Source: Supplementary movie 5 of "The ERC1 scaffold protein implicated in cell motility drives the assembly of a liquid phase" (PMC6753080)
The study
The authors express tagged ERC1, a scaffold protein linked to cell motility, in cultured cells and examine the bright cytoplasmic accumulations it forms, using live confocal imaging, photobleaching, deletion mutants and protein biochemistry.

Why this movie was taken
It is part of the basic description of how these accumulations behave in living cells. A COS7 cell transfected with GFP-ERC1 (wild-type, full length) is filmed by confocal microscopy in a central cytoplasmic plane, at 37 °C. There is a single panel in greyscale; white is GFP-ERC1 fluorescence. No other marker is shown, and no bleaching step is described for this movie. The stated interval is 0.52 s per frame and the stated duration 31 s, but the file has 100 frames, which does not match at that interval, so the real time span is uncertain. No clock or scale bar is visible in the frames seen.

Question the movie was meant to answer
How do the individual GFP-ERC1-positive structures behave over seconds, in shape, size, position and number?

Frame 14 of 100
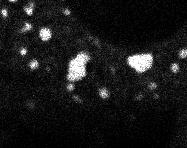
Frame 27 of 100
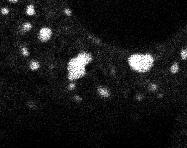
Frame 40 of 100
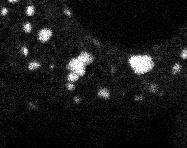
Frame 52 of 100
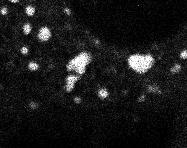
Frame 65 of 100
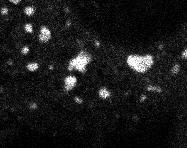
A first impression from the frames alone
One lobe leaves its parent while fusing with a neighbour: fission and fusion may be coupled. Seen: the lower end narrows and a seam appears by frames 32-37. A cleft then opens above the lobe over frames 43-51, while the neck to the neighbour fills. By about frame 60 the link to the parent is gone. Established: surface tension drives fusion and opposes splitting, so a split needs an outside force or an existing boundary. Inference: the two events overlap in time and lie on one axis. The neighbour may be tethered and draw the lobe away as it wets it, so ERC1 would be handed from one body to another. The seam begins before the neck fills, so fusion alone cannot have started the split. Caveat: the parent may have been several incompletely merged bodies from the start.

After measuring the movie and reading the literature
Protein droplet lobe splits off and joins neighbour
In one event in one cell, a lobe of a protein droplet moved away from its parent and merged with a small neighbour at nearly the same time; the source paper already shows this event, and a single example cannot show that joining causes splitting.

In one COS7 cell, in one event, the lower lobe of an elongated GFP-ERC1 body comes away and merges with a small droplet just below. The first reader described this correctly. What causes it was not and cannot be tested here: there is one plane, one label and no second event.

Until frame 33 lobe and parent are continuous within the limits of a partly saturated image. A seam appears by frame 37, pauses, and opens over frames 43-59. The gap to the neighbour fills mainly over frames 43-53. Drift and repeated frames are excluded, and the summed signal stays steady through the event, so sliding in the plane is more likely than focus. The seam looks earlier than lasting neck filling, but a bootstrap on unsmoothed frames leaves the order open: the intervals for both onset and midpoint differences include zero.

Are the events coupled? Overlap alone cannot say. One lobe lies between two gaps, so moving it opens one and closes the other, and both necks follow lobe position. Once slow trends are removed, little coupling remains. An earlier near-contact at frames 17-21 did not disturb the parent. During fusion the neighbour's far edge moves outward, though it had been nearly as far out at the start. The cleft opens from one side. I lean, at about 45%, to an unlabelled agent or local motion displacing the lobe. An old internal boundary is the main rival, and the two can act together.

Several measurements count against a tidy story. Of 11 other spots, 5 moved more than a pixel the same way, one moved the opposite way and 5 barely moved, so there is no shared flow. The merged body rounds with a time constant near 28 frames, about 14.5 s, much slower than the 4.5 s mean, or the roughly 2-8 s range, of the paper's 22 fusions.

No other movie repeats the event (0 of 4, two of which cannot test it). Movie 4 has one fusion without a split; movie 6 has one tail retraction without third-body fusion. Two bodies in the main movie become two-lobed without a partner, neither a complete split.

The authors already present the event: Figure 1e shows it and the legend says splitting "followed by fusion". The pixels add only that the steps overlap. The nearest mechanism in print is ER tubules crossing the neck at every scored P-body and stress-granule fission; whether that applies to ERC1 is unknown. This is a real, published event with an untested idea attached.

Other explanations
1. Touching, incompletely merged bodies separating along an old boundary: about 30%. For: multilobed from the start; the seam forms at a definite line; clipping can hide an earlier seam; slow rounding suggests material that does not relax fast. Against: neck 0.95 or more for 33 frames, though partly saturated. Compatible with outside force.

2. True coupling, with a tethered neighbour drawing the lobe off: about 10%. For: overlap, one axis, fusion completed before the split; and the order at onset is not statistically settled, so fusion-led splitting is not formally excluded. Against: an earlier near-contact at frames 17-21 (neck 0.65) left the upper neck at 0.98-1.00; detrended coupling is weak; two other bodies become two-lobed without a partner (upper left, frames 66-80; centre, frames 88-100), the first confounded by fading and neither a complete split.

3. Tilt or focus shift: about 13%. For: one plane, later focus change. Against: in-plane sliding, steady summed signal over frames 25-65, right body steady to about 2% to frame 57.

4. Drift, splice or display artefact: about 2%.

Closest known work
Nearest: PMC6753080 (opened; the source), same event, captioned as split then fusion. Left as new: neck measurements, overlap, slow rounding; all from one event.

PMC10088059 (opened): ER tubules crossed the neck at 100% of scored P-body and stress-granule fissions, sometimes before constriction. Same: seconds-scale condensate fission, argued to be active. Different: RNP granules in U-2 OS with an ER marker; no simultaneous fusion described in passages read.

PMC9106579 (opened): microtubules adhere to and can deform stress granules. Different: no split-and-fuse event in passages read.

PMC8514506 (not opened): condensate fusion dynamics; bears only on fusion.

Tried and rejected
- Neck-level correlation as evidence of coupling: rejected; two opposite ramps always give it, and it falls to about -0.3 detrended.
- "The split clearly starts first": narrowed after the bootstrap intervals included zero.
- "Shared local flow": weakened; spots move inconsistently.
- "Fusion follows the paper's capillary time": kept for neck filling only; rounding is about three times slower than the paper's mean.
- Automatic two-peak tracking: wrong crops for two main-movie bodies and jumping peaks; discarded, including its movie 4 and movie 6 numbers. The corrected fixed-seed version detects the known movie 4 fusion, 0.48-0.78 rising to 0.98-1.00 near frame 58. Movie 6 rests on images, not a number.
- Misplaced spot windows in a check ("mid droplet", "dotL", "low-left", "round UL"): not used.
- Free fit of aspect-ratio relaxation failed.

